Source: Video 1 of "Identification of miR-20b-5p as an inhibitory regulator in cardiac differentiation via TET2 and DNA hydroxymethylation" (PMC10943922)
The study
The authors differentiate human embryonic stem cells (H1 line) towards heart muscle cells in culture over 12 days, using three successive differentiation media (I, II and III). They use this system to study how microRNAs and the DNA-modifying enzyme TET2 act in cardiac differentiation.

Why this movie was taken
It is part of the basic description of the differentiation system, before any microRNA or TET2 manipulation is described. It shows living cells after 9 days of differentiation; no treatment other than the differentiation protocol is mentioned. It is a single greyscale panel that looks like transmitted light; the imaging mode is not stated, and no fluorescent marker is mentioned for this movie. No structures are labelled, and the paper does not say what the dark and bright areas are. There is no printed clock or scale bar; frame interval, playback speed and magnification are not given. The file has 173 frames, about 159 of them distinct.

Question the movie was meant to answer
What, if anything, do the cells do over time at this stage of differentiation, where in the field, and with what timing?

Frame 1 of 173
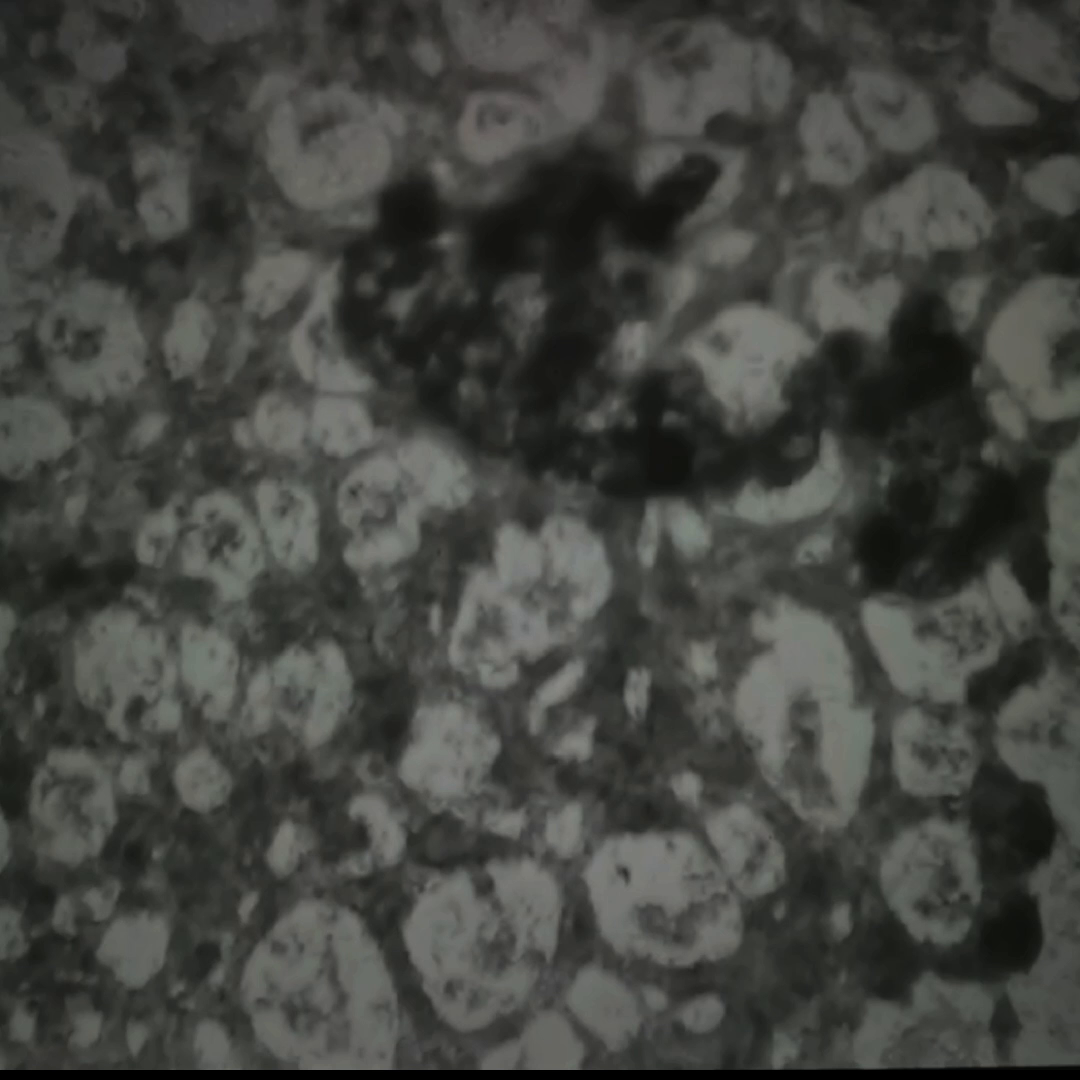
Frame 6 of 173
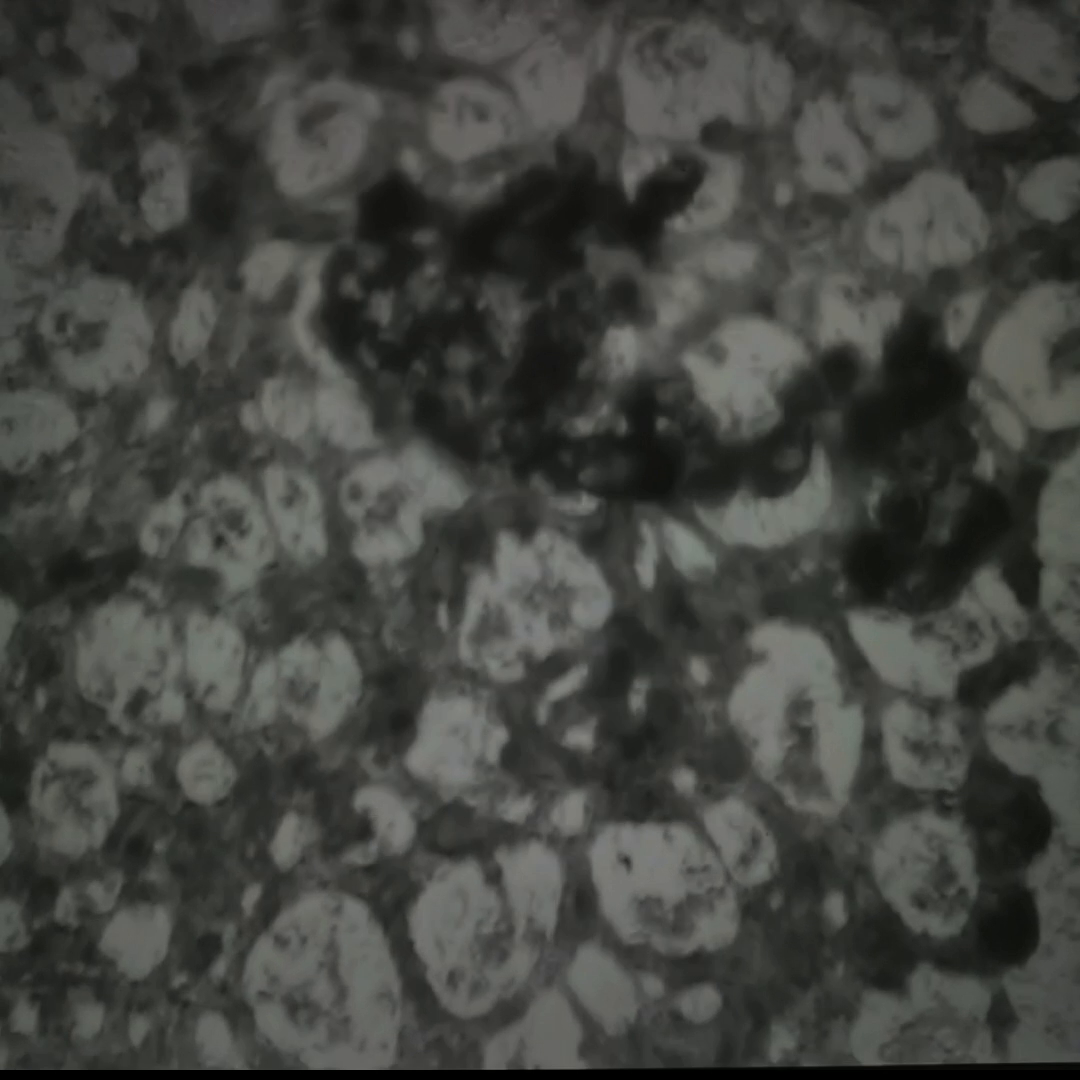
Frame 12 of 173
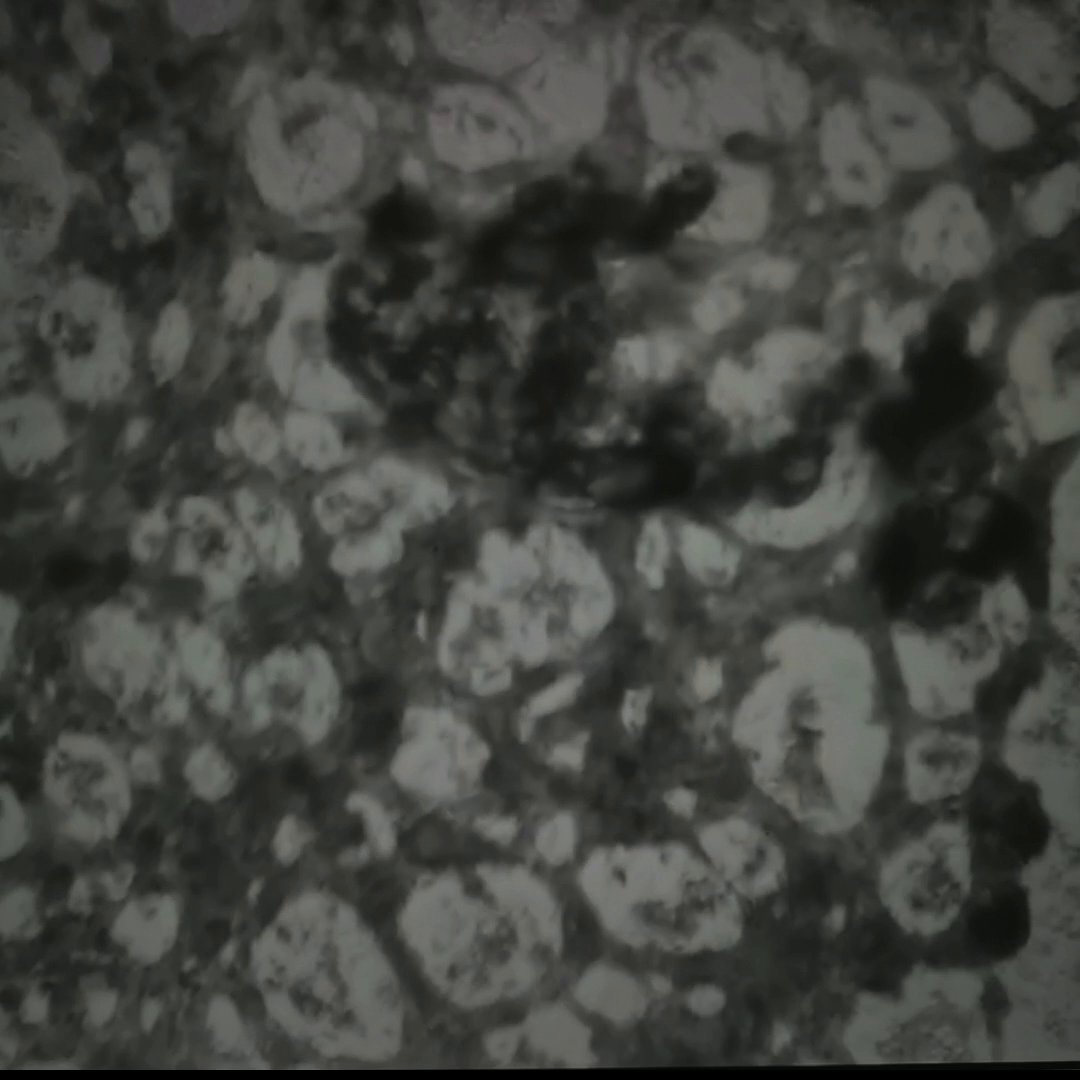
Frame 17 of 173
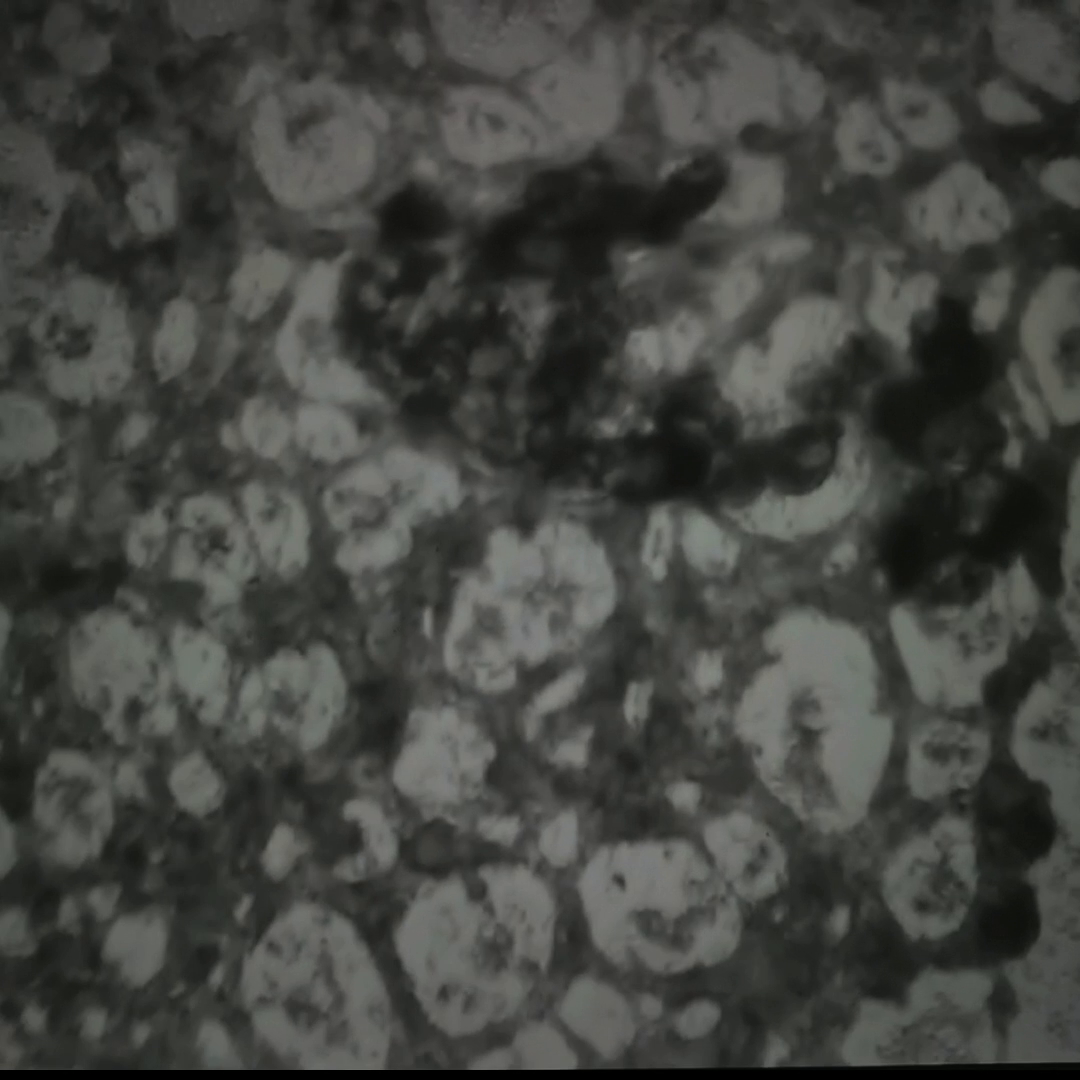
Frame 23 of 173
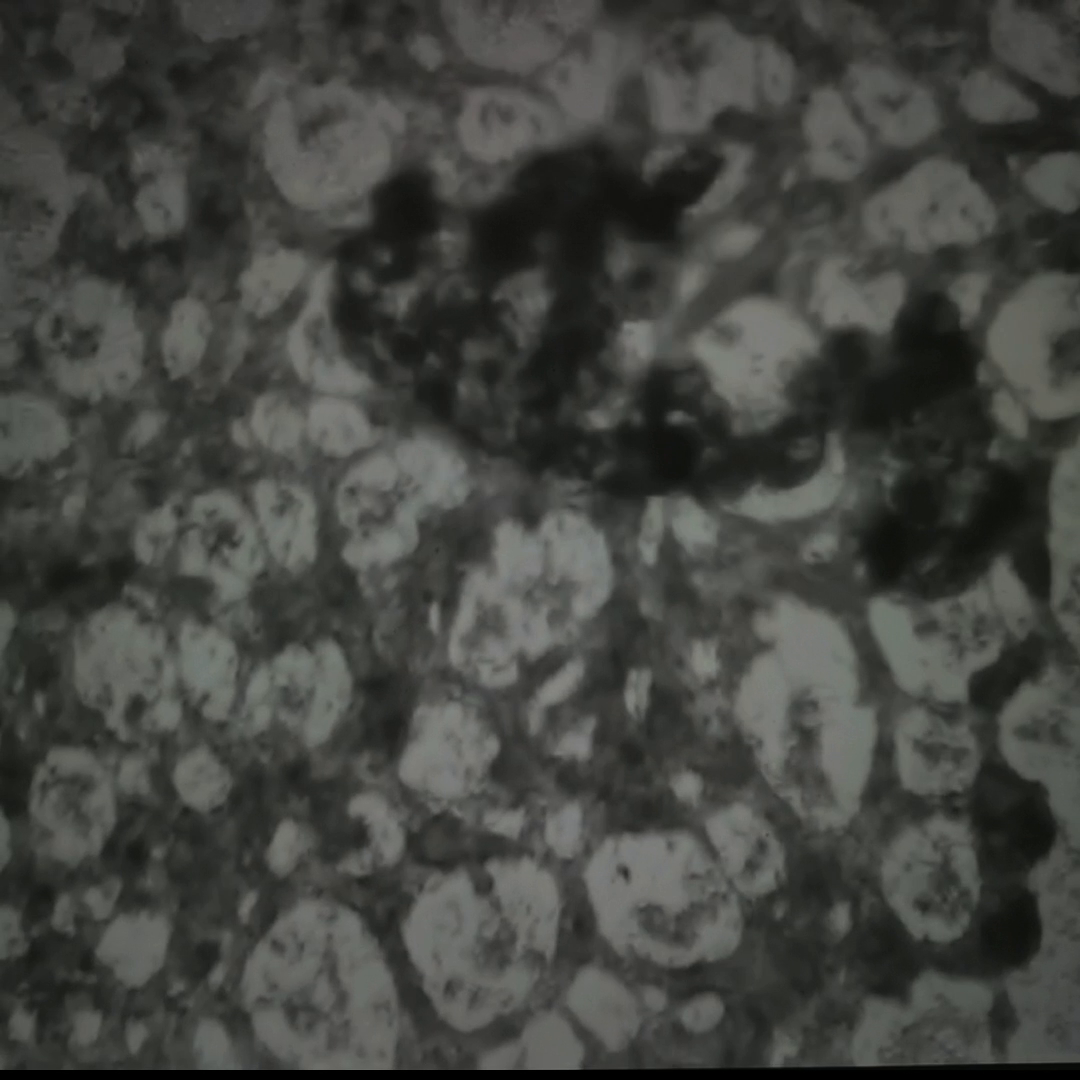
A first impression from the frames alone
The contraction circulates: gaps close in a fixed anticlockwise order and the last region hands on to the first. Seen: in every cycle, pale gaps become smallest in one order: above the large mass, its flank, below it, the lower left and beyond the second mass, the upper right, between the masses, then above again (for example 86, 89, 90-93, 95-97, 101, 104, 108). The sheet is never wholly at rest, and one full turn takes about as long as one cycle (about 22 frames). Established: waves of excitation can circle a poorly conducting obstacle in coupled cardiomyocytes. Inference: this day-9 sheet probably sustains spontaneous re-entry instead of ordinary pacemaker beating. If so, a beat rate read from such a culture reflects path length and conduction, not pacemaker maturity. A pacemaker beside a line of block, or uneven attachment and stiffness, could look alike.

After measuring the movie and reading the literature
Contraction travels around two dense cell masses
In a single video of day-9 human stem-cell-derived heart cells, each contraction travels anticlockwise around two dense cell masses and the start region contracts again soon after the last; whether this is a self-sustaining circulating wave or a pacemaker at the picture edge is not settled.

What cannot be shown comes first. No voltage, calcium or stimulus data exist for this culture, there is one movie, and my check for a continuous return path came out partly against re-entry. The paper uses the movie only to show that day-9 cells beat; none of the figures I viewed shows motion.

The movement is real and ordered. Measured as local area strain, contraction begins in the upper right, sweeps over the large mass, reaches its left flank and the tissue below it together, then appears at the lower right, right edge and upper right again. Apart from the flank/below tie this order holds in 7 of 7 cycle windows, with a period near 22.5 frames and no rest between beats. Around both masses the phase turns once in 16 of 16 main loop measurements and 6 of 6 with a second flow method; loops elsewhere give none in 6 of 6. The turn is less clean than that suggests: light smoothing gives two turns on one loop in 4 of 4 stretches, the largest loop agrees in 6 of 8, and the second method shows phase jumps of up to 8.1 frames. The left and lower left form an outgoing arm rather than stations on a ring.

Is it re-entry? In favour are the pulse-like contractions, the outward spread, and the sequence lower right, upper right edge, upper right in 28 of 28 measurements. These are seven windows analysed four ways, so not independent. Against it, contraction nearly vanishes beside the second mass and reappears at y=300 before y=420 in 26 of 28. That is what a pacemaker or an incoming wave at the picture edge would do. A circulating wave could also pass outside the frame or through tissue that barely deforms. Two-component synthetic motion gives the same phase turn, and the masses swing on ellipses, so the turn alone is not proof.

I put re-entry at about 50%, an edge source with one-sided block at 35%, passive swinging at 11% and artefact at 4%. Spontaneous re-entry is known in human iPSC rings (PMC7070090), rat monolayers (PMC4452796) and HL1-6 colonies (PMC6004038). What would be new is only the setting. The first reader's claim that beat rate here reflects path length is untested, and I would not extend it beyond this field. Calcium or voltage mapping of a wider field, with a timed stimulus, would decide.

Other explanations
1. A pacemaker, or a wave entering, at the right edge near y=300, with block along the second mass; the wave then crosses the field in almost one period. About 35%, raised after a check. For: y=300 leads its neighbours below (26 of 28) and the upper right (28 of 28), as from a local source; strain vanishes at y=480; the frame ends there. Against: lower right precedes y=300 in 28 of 28 by a nearly fixed delay, so crossing time would have to match the period in every beat; block must be one-sided. With one steady rhythm that match cannot be tested.

2. Passive swinging of stiff masses pulled by asynchronous patches. About 11%. For: masses move on ellipses (16.8x7.7 and 20.4x9.6 px); mass displacement predicts 84-85% of ring strain, though two regressors at one frequency fit nearly anything; synthetic two-component motion winds once. Against: opposite sides correlate -0.5, not -1; pulse shape; far-field spread.

3. Flow, focus, dropped-frame or camera artefact. About 4%. For: smoothing 6 winding unstable, second-method jumps to 8.1 frames. Against: second method, off-mass loops 0 in 6 of 6, repeated order in 7 of 7.

4. Synchronous beating with uneven stiffness: effectively excluded (quadrature ratio).

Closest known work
Nearest, opened: PMC7070090, human iPSC-cardiomyocyte rings in which re-entrant waves start spontaneously and set a fast, diameter-dependent rate (2-4 Hz versus 0.21 Hz). Same: spontaneous circulation without rest. Differs: engineered ring, calcium imaging proves the wave.
PMC4452796 (opened): spontaneous re-entry in neonatal rat monolayers, calcium mapped, uneven speed around the loop. Differs: rat; its phase-contrast video was not used for a map.
PMC6004038 (opened): HL1-6 colonies re-enter spontaneously around lines or groups of blocked cells. Differs: mouse line, fluorescence.
PMC5509676 (opened): hESC atrial sheets, single-site pacemaking, rotors induced by rapid pacing; also illustrates a focal source in a corner of the image, like my main rival. Cites Kadota 2013 (lead, not opened).
PMC7511828 (opened): motion vectors in hiPSC-CM sheets; searched passages report no rotation.
PMC10850789, PMC6224482: abstracts only.
Left as new: the setting only, a primary day-9 differentiation dish with self-formed dense masses, seen by contraction in plain video (one movie), if it is re-entry.

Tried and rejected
Continuous climb up the right edge: claimed at first from a check, withdrawn after a check. Strict ring order flank-then-below: 1 of 7 only. Winding at smoothing 6 (-2 in 4 of 4 on one loop) and on the inner and outermost ellipses: unstable, reported but not relied on. Mass-displacement regression: not decisive. Whole-file period fit: R2 0.63, spoiled by frames 63-64. Short interval near that jump: shared by all regions, so not biology. Beat rate and wave speed: no clock or scale, not calculated.

